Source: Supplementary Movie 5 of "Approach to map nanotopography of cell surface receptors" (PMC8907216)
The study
The authors develop a way to map receptors on the surface of T cells in three dimensions with single-molecule localization microscopy. Cells that normally grow in suspension must be held close to the glass for this, so the authors compare different coatings of the coverslip.

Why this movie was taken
It is one of three films of cell mobility on coated coverslips (glycine, poly-L-lysine, serum). Here the glass was coated with serum-containing medium. Living Jurkat cells (a human T-cell line) in colour-free RPMI medium were seeded into the imaging chamber at 37 °C, with recording started before seeding. There is one panel, in greyscale phase contrast with a 20x objective; no fluorescent marker is shown, and brightness reflects optical phase differences, not a protein. The stated total time is 15 min, with acquisition given as 20 frames per second and playback as 75 frames per second. No clock or scale bar is visible in the frames seen.

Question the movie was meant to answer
How do the cells behave on serum-coated glass after they are added, in position, movement and shape?

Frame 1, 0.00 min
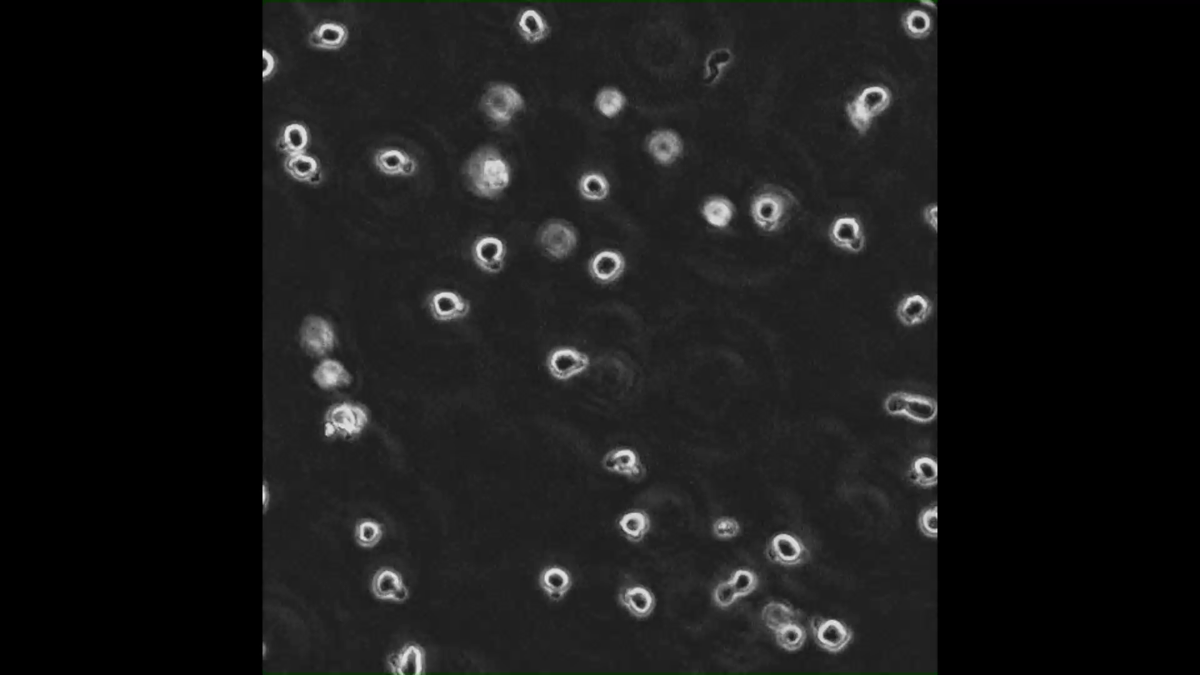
Jurkat cells are leukaemic T cells that grow in suspension, each rounded by a contractile actin cortex around a large nucleus, with membrane folds and microvilli too fine to resolve here. Gravity brings them to the glass, and what follows depends on its coating. Serum leaves a mixed protein layer: albumin generally blocks sticking, whereas fibronectin and vitronectin can engage T-cell integrins. Poly-L-lysine, by contrast, holds cells by charge. The film therefore tests whether serum proteins anchor the cells, let them crawl or leave them loose, which matters because receptor mapping needs a cell that stays still without being deformed.

The population is still arriving. Many cells already lie near the focal plane, sharply outlined by phase halos, while others are blurred discs and a few only faint diffraction rings, so they are probably still sinking at different heights. Most settled cells remain compact, with no broad spread lamella. Several carry one small knob at an edge, which could be a bleb, a uropod-like tail or an early protrusion; one frame cannot separate these. Touching pairs and a two-lobed cell may be chance contacts or divisions. Being near the glass does not prove attachment, so later movement must show which cells are held.

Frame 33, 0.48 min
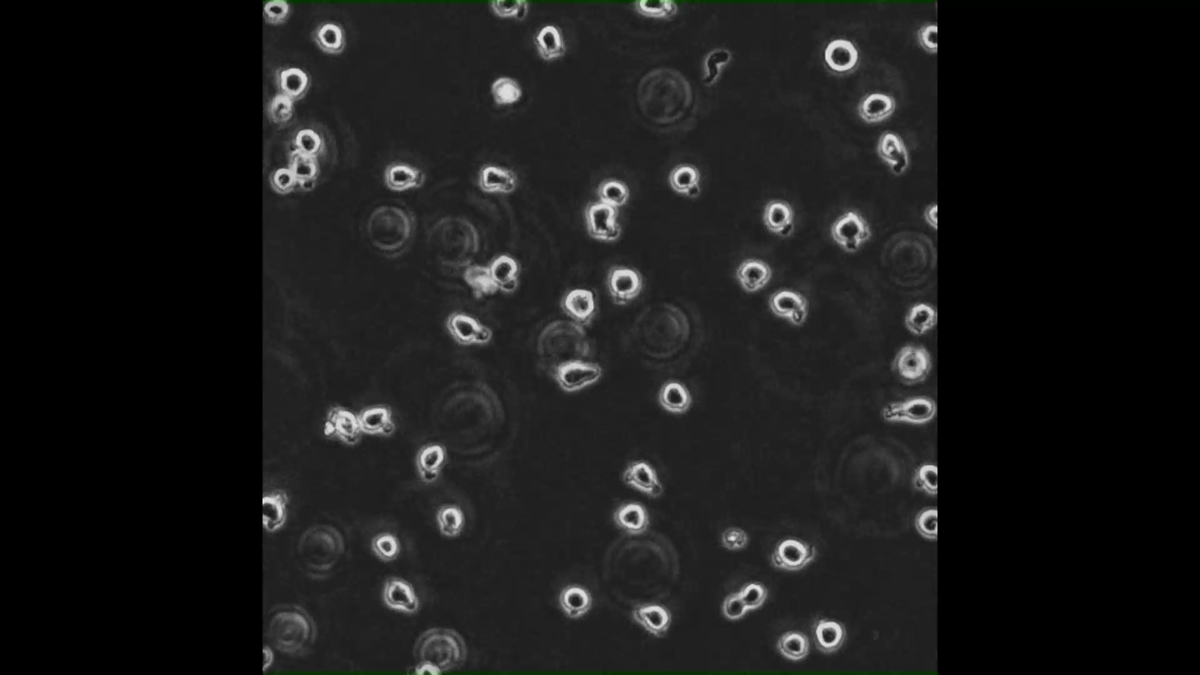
The seeded cells are completing their fall and losing speed as they reach the glass. Several blurred cells sharpen into haloed bodies, and the settled population grows while new faint ring patterns show that others are still sinking. One out-of-focus cell sweeps several diameters and then slows beside a settled neighbour, as expected if residual flow from seeding is weaker near the surface.

Contact does not yet mean anchorage. Most settled cells slide slowly in roughly the same direction, often by half a diameter or more, past a dark fragment that stays put, so the stage is not drifting. This shared motion fits weak flow better than crawling. A few cells barely move, perhaps because they are already held by adhesive serum proteins.

Some arrivals become angular or gain a small knob soon after landing. Knobs often point downstream, so drag on a loosely tethered cell may shape them, although blebbing or early protrusion remains possible. No broad lamella has formed.

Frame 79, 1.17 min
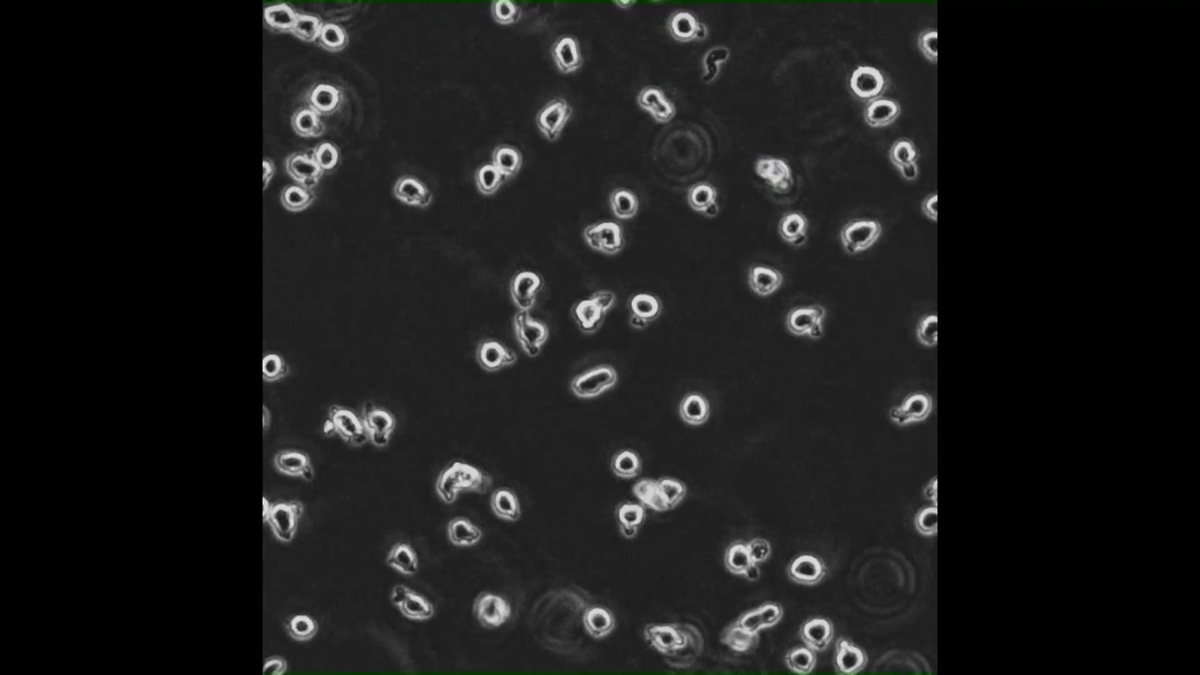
The serum layer is now catching some arriving cells within seconds while others keep sliding, so anchorage differs between cells. Near the top of the field, a cell that was still bright and unfocused at 0.48 min lands, stops by about 0.7 min and holds its place as an angular teardrop. Near the centre, another slows abruptly on landing but keeps creeping. Many rounded neighbours still drift together by roughly half to one diameter, so weak flow probably still moves loosely held cells. Arrest could reflect integrins binding adsorbed fibronectin or vitronectin, or nonspecific sticking.

Shape no longer simply follows the drift. One central cell grows a stubby lobe sideways to slightly upstream and keeps it, and others carry upstream tails. This weakens my earlier drag explanation: upstream tails could be tethers, whereas the lobe suggests active protrusion or a persistent bleb. The elongated central cell has become a smooth rod without flattening. The large bright crescent is probably a newcomer over a settled cell, not spreading.

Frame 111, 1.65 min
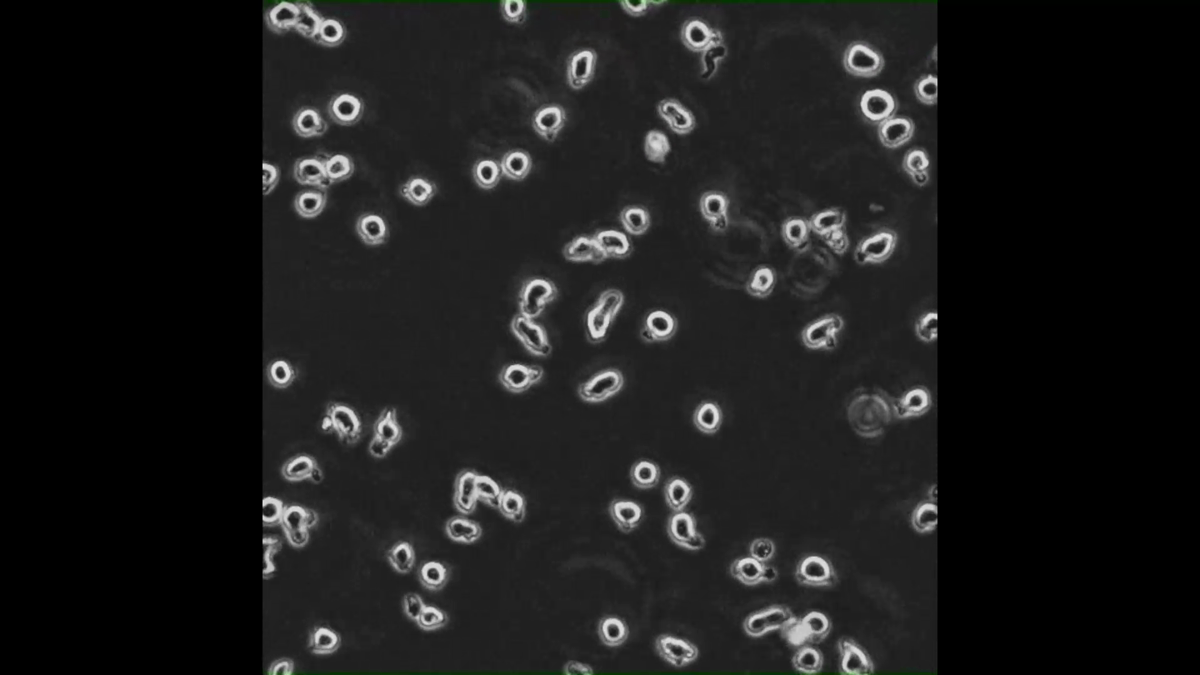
The serum layer is now sorting the cells into held and loose ones, and some of the held cells are changing shape on their own. The teardrop cell near the top and an angular cell right of centre barely move while many neighbours drift half a diameter or more. Both become more compact, which fits cortical contraction or partial rounding over a small contact. Two touching pairs separate because one partner stays while the other drifts, so those contacts were weak.

The central lobed cell changes most: its lobe lengthens and widens until body and lobe form one rod. Cytoplasm probably moved into a bleb-like protrusion as the cortex contracted elsewhere, though actin-driven extension is possible. The lobe extends across and partly against the drift, which argues against drag. The cell elongates without crawling or flattening.

Newcomers still land; two slow and stop beside settled cells. The former crescent resolves into two bodies, supporting overlap rather than spreading.

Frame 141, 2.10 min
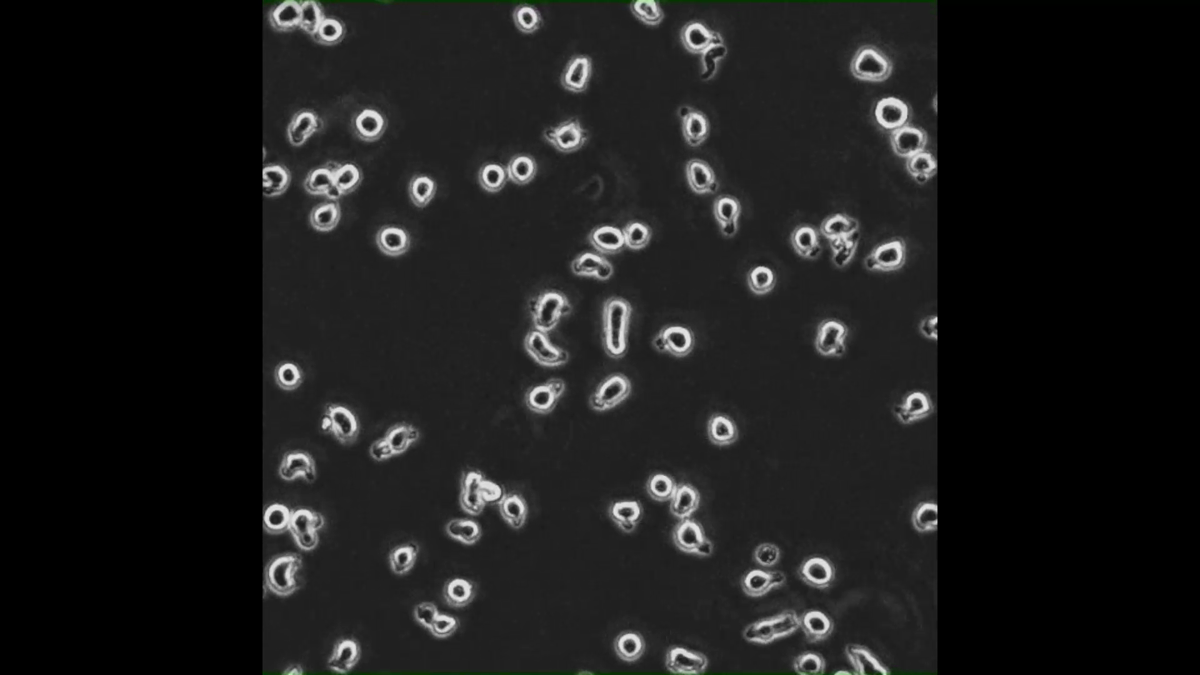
The serum layer is holding some cells through small contacts while their bodies stay free, giving both anchorage and motion. At lower left, one cell's dark end knob stays in place while its body swings around it. This supports the tether idea: flow probably turns the body about a small adhesion, although active bending could contribute. Several compact or irregular cells nearby hardly move, whereas many round cells still drift together by half to nearly one diameter.

Landing remains quick: the blurred cell above centre focuses by about 1.8 min, slows to a creep and gains a small downstream knob. An older neighbour's knob lengthens into a stalk, and another cell becomes spindle-like with two opposite points, probably through local protrusion or cortical contraction.

The central rod gains little length; it straightens, evens out in width and rotates as it drifts. Cytoplasm has probably been redistributed without a clear front and rear. Still no broad lamella forms, and fewer newcomers remain visible.

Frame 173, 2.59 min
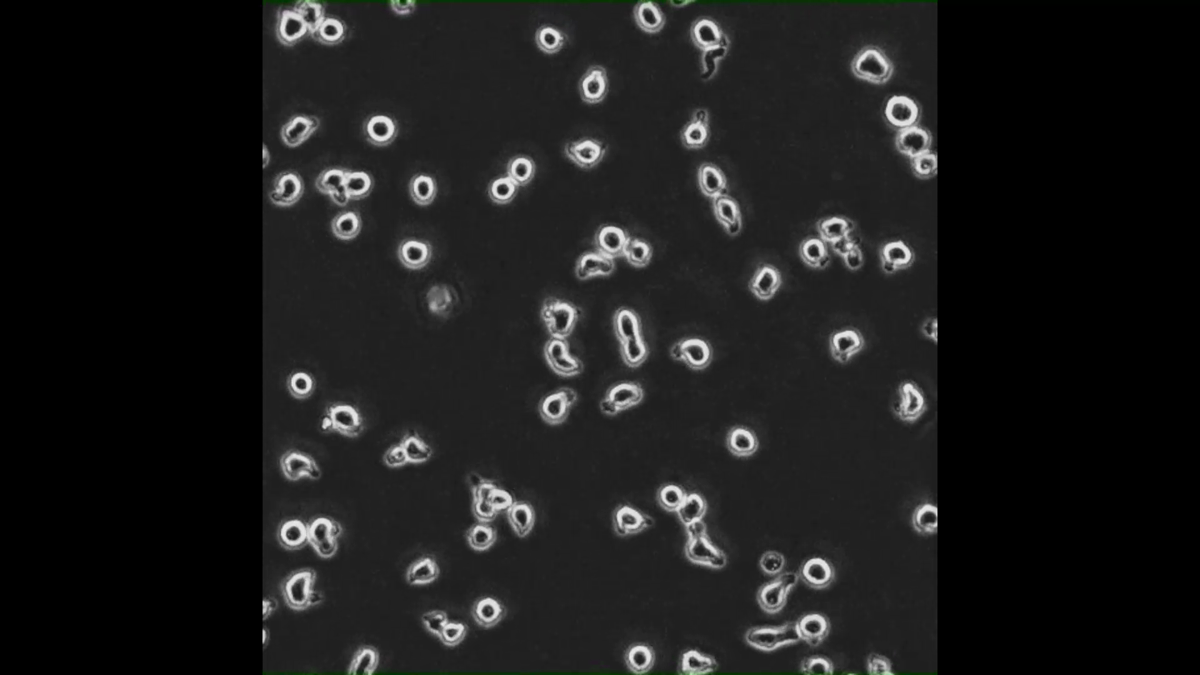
The loosely held cells are still being carried by flow, while their cortices reshape them much faster than they gain any footing. A faint out-of-focus object crosses nearly half the field in about 25 s, in the same direction as the settled cells but much faster, which supports residual flow that weakens near the glass. The fixed fragment and triangular cell at upper right scarcely move. A drifting cell catches a nearly stationary stalked neighbour, whose stalk merges into a spindle-shaped body.

The central rod develops a clear waist from about 2.4 min and becomes a dumbbell. Local actomyosin constriction is likely; an early cleavage furrow is possible, but no separation is visible. In the lower left, a two-lobed cell shifts its bulk into its downstream lobe, leaving a small knob that disappears by about 2.5 min. This resembles bleb-driven body flow followed by rear retraction, without sustained crawling.

Another newcomer appears, still unfocused, and no broad lamella forms.

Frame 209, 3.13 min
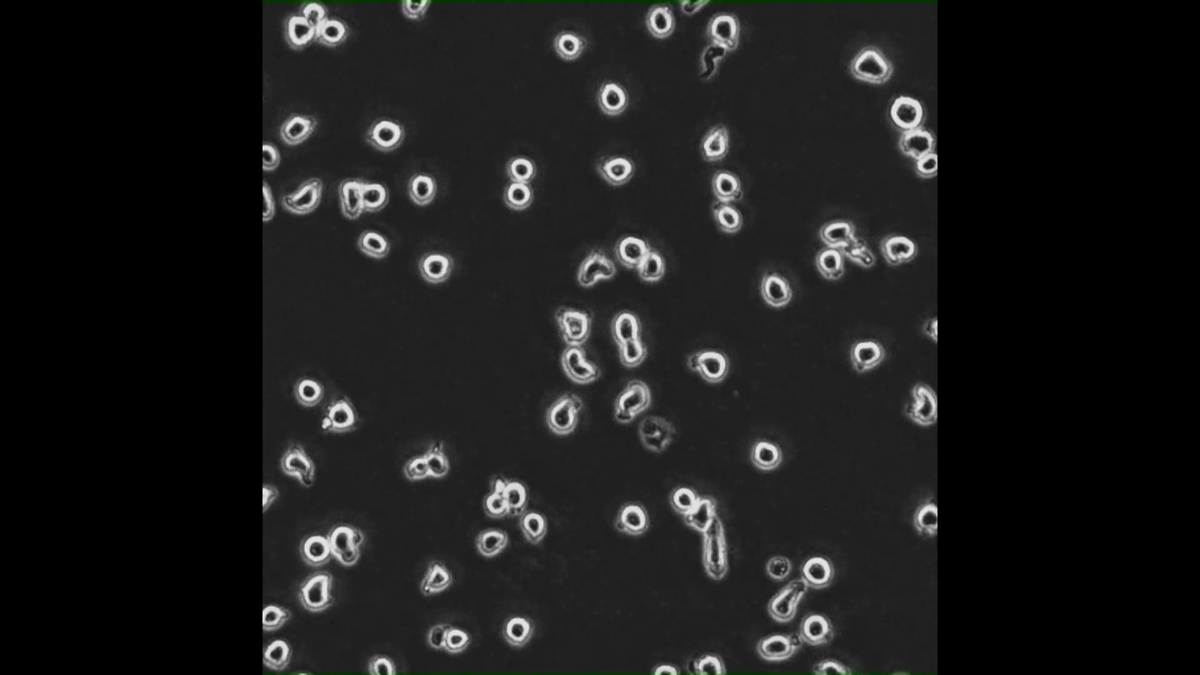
The newest arrival slows steadily as it settles, giving the clearest support yet for flow that weakens toward the glass. It passes settled cells without being caught, and its travel per time step falls roughly fivefold while it is still unfocused, so slowing need not mean adhesion.

Lower down, the serum layer keeps separating held from loose cells. In one touching pair, the upper cell stays put while its partner swings around it without detaching. Elsewhere, two cells drift off a bent neighbour that holds its place. The dumbbell also stops drifting, suggesting new anchorage. Its waist persists between unequal lobes without separation; stable cortical constriction seems likelier than progressing cytokinesis.

Several cells become more compact: the upstream stalk retracts, a spindle beneath it shortens, and the two-pointed cell loses its tips. Cortical contraction probably pulls these protrusions in. One cell in the lower centre instead straightens into a long rod, its upstream end still touching a neighbour; flow on a tethered body or active extension could explain this. No broad lamella forms.

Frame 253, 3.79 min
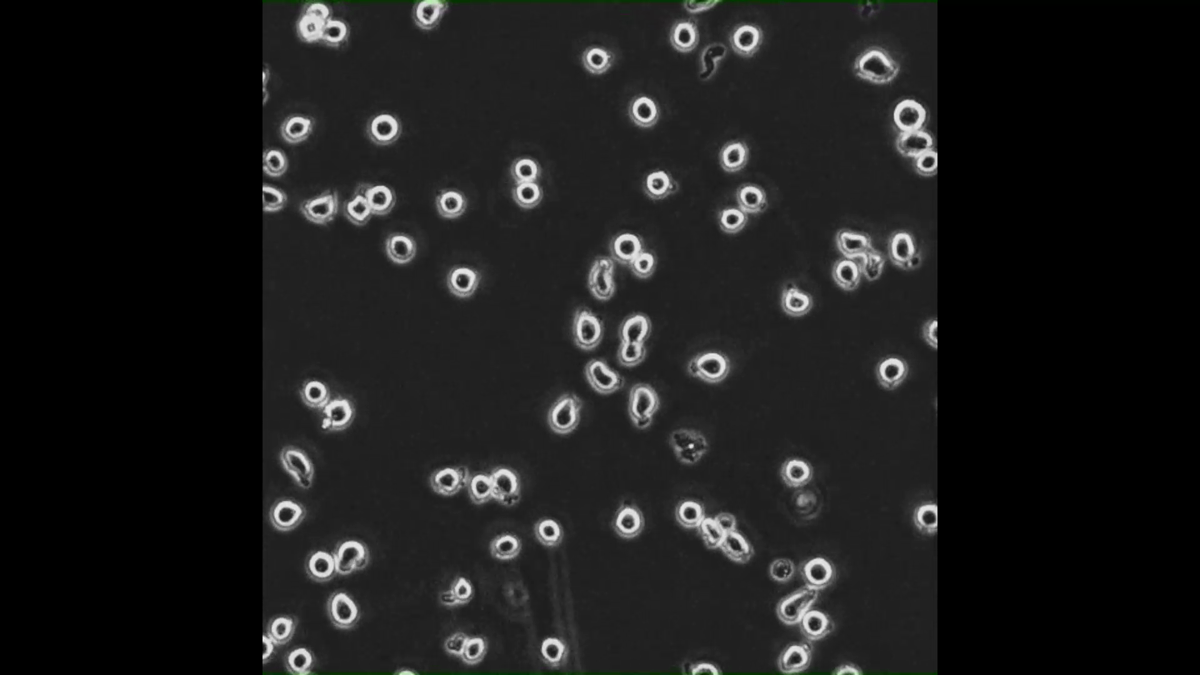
Cortical contraction now dominates shape change among the weakly held cells. The lower-central rod loses nearly half its length within about 40 s while staying beside its neighbour, and a small rounded body appears near their junction, where the rod's upstream end had been. This reversal argues against stable spreading; actomyosin probably pulled the extension in. Eased drag is an unlikely cause, because loose cells drift only slightly more slowly and another unfocused object still sweeps past far faster than they do. Angular and teardrop cells elsewhere become oval or round, whereas a bent cell at left straightens in place.

Rounding does not decide anchorage. Many compact cells still drift about one diameter, including one that leaves the fixed fragment, yet several equally round cells stay put. Retention therefore probably depends on small basal contacts hidden in this view. The dumbbell keeps its waist and barely moves; its lower lobe looks smaller, but no separation follows.

Last interval's "newest arrival" remains dark, granular and without a normal halo as it drifts on. It may be a dying, permeable cell or debris rather than a healthy cell still descending, so its slowing is weaker evidence for the flow gradient than I suggested.

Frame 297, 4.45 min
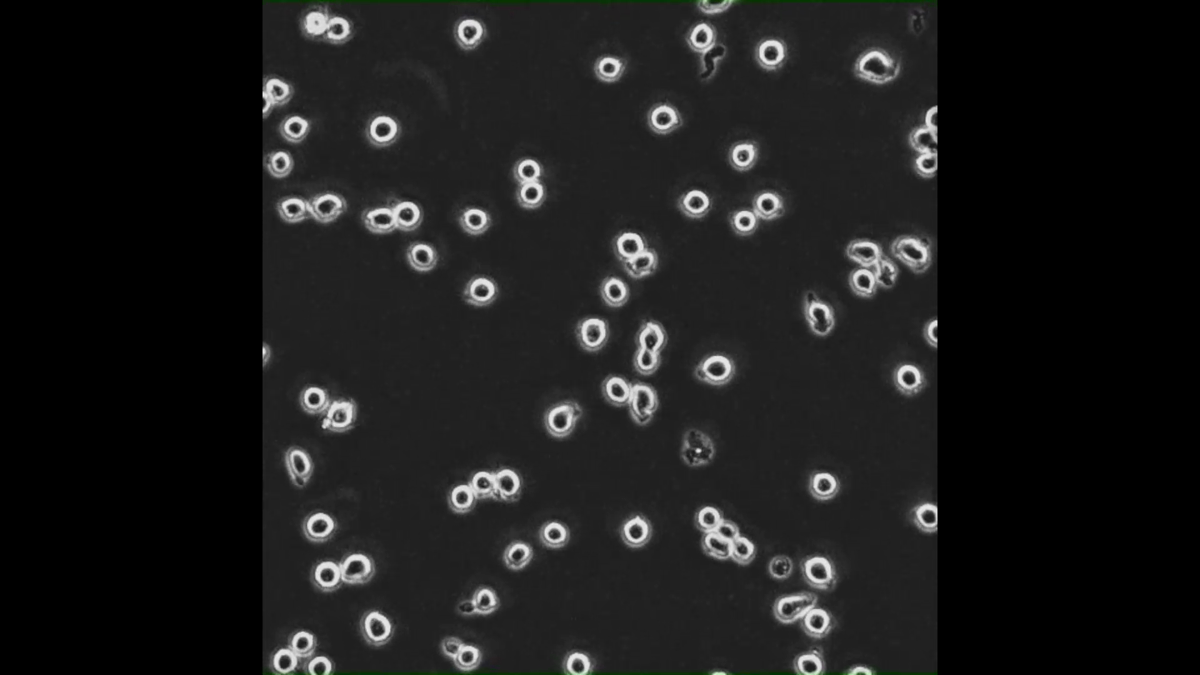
Flow still carries the loosely held cells, and the cells now show that a knob or tail need not be an anchor. Right of centre, one cell draws out a dark upstream tail from about 4.0 min, then bulges downstream by 4.34 min and lengthens. Its tail tip moves along with it by more than half a diameter, so this is not a fixed tether. Blebbing at one end with a uropod-like rear is plausible, but steered crawling is not shown. A faster drifting cell swaps protrusions: its downstream knob fades by about 3.9 min and an upstream one appears within a few seconds, while the body moves only about a quarter of a diameter. Rolling over that distance could not carry one knob to the opposite side, so the cortex probably retracts one protrusion and makes another; the cell is round again by about 4.4 min.

Two bent central cells round up as they drift, probably by cortical contraction; one comes to rest against a nearly stationary neighbour. Two unfocused objects sweep past much faster than settled cells, renewing support for slower flow near the glass. The dumbbell keeps its waist but drifts again, so its earlier pause was not lasting anchorage. No broad lamella forms.

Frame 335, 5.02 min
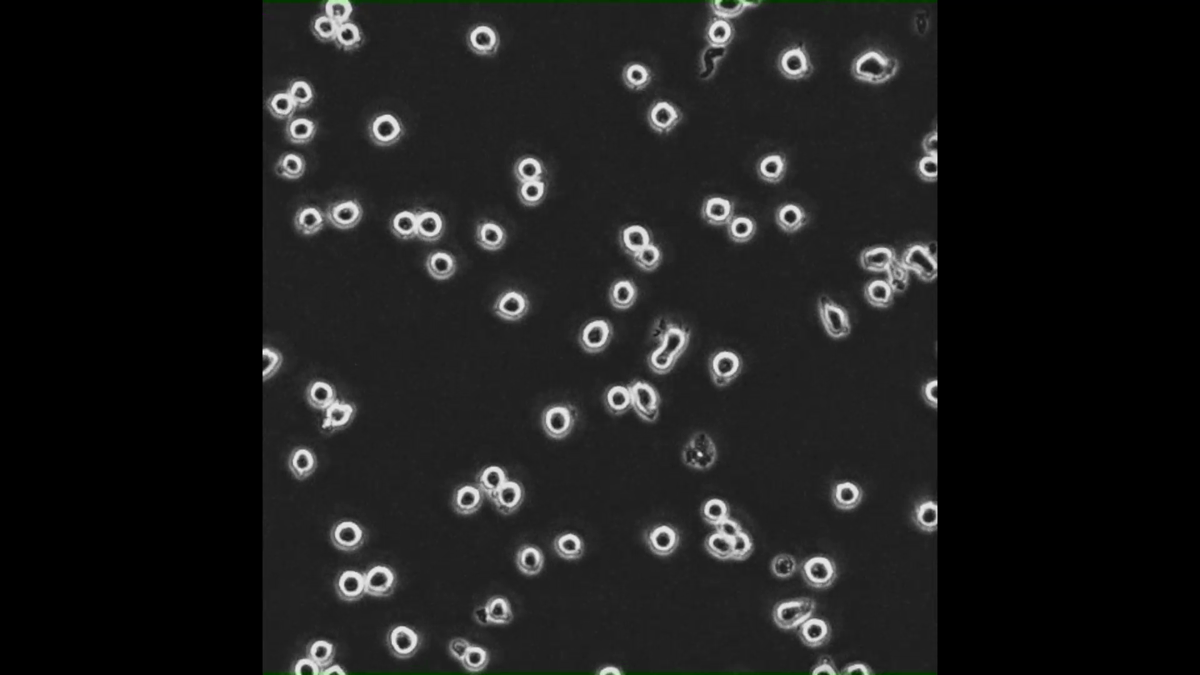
The dumbbell cell is now reorganising its surface and interior together. From about 4.73 min, thin, phase-dark spiky projections appear around its upper lobe, and by 5.02 min its waist has widened into a more continuous curved rod. Cytoplasm probably flowed through the neck as cortical tension relaxed, which further weakens the cleavage-furrow reading. The projections may be actin-rich filopodia or ruffles, or retraction fibres left as the lobe moved downstream; the cell still drifts, so they show no firm anchorage.

Just right of centre in the upper field, one round cell barely moves along the drift direction while its right-hand partner leaves and another cell arrives from upstream to touch it. Rounded shape is therefore compatible with retention, and these cell contacts remain weak. The tailed cell keeps its upstream tail but narrows into a spindle as it drifts, probably through cortical reshaping.

A faint unfocused object races past early on, again fitting faster flow above the glass. At upper left, a bright overlapped object abruptly resolves into separate cells by 4.93 min, probably as a stacked cell slips down.

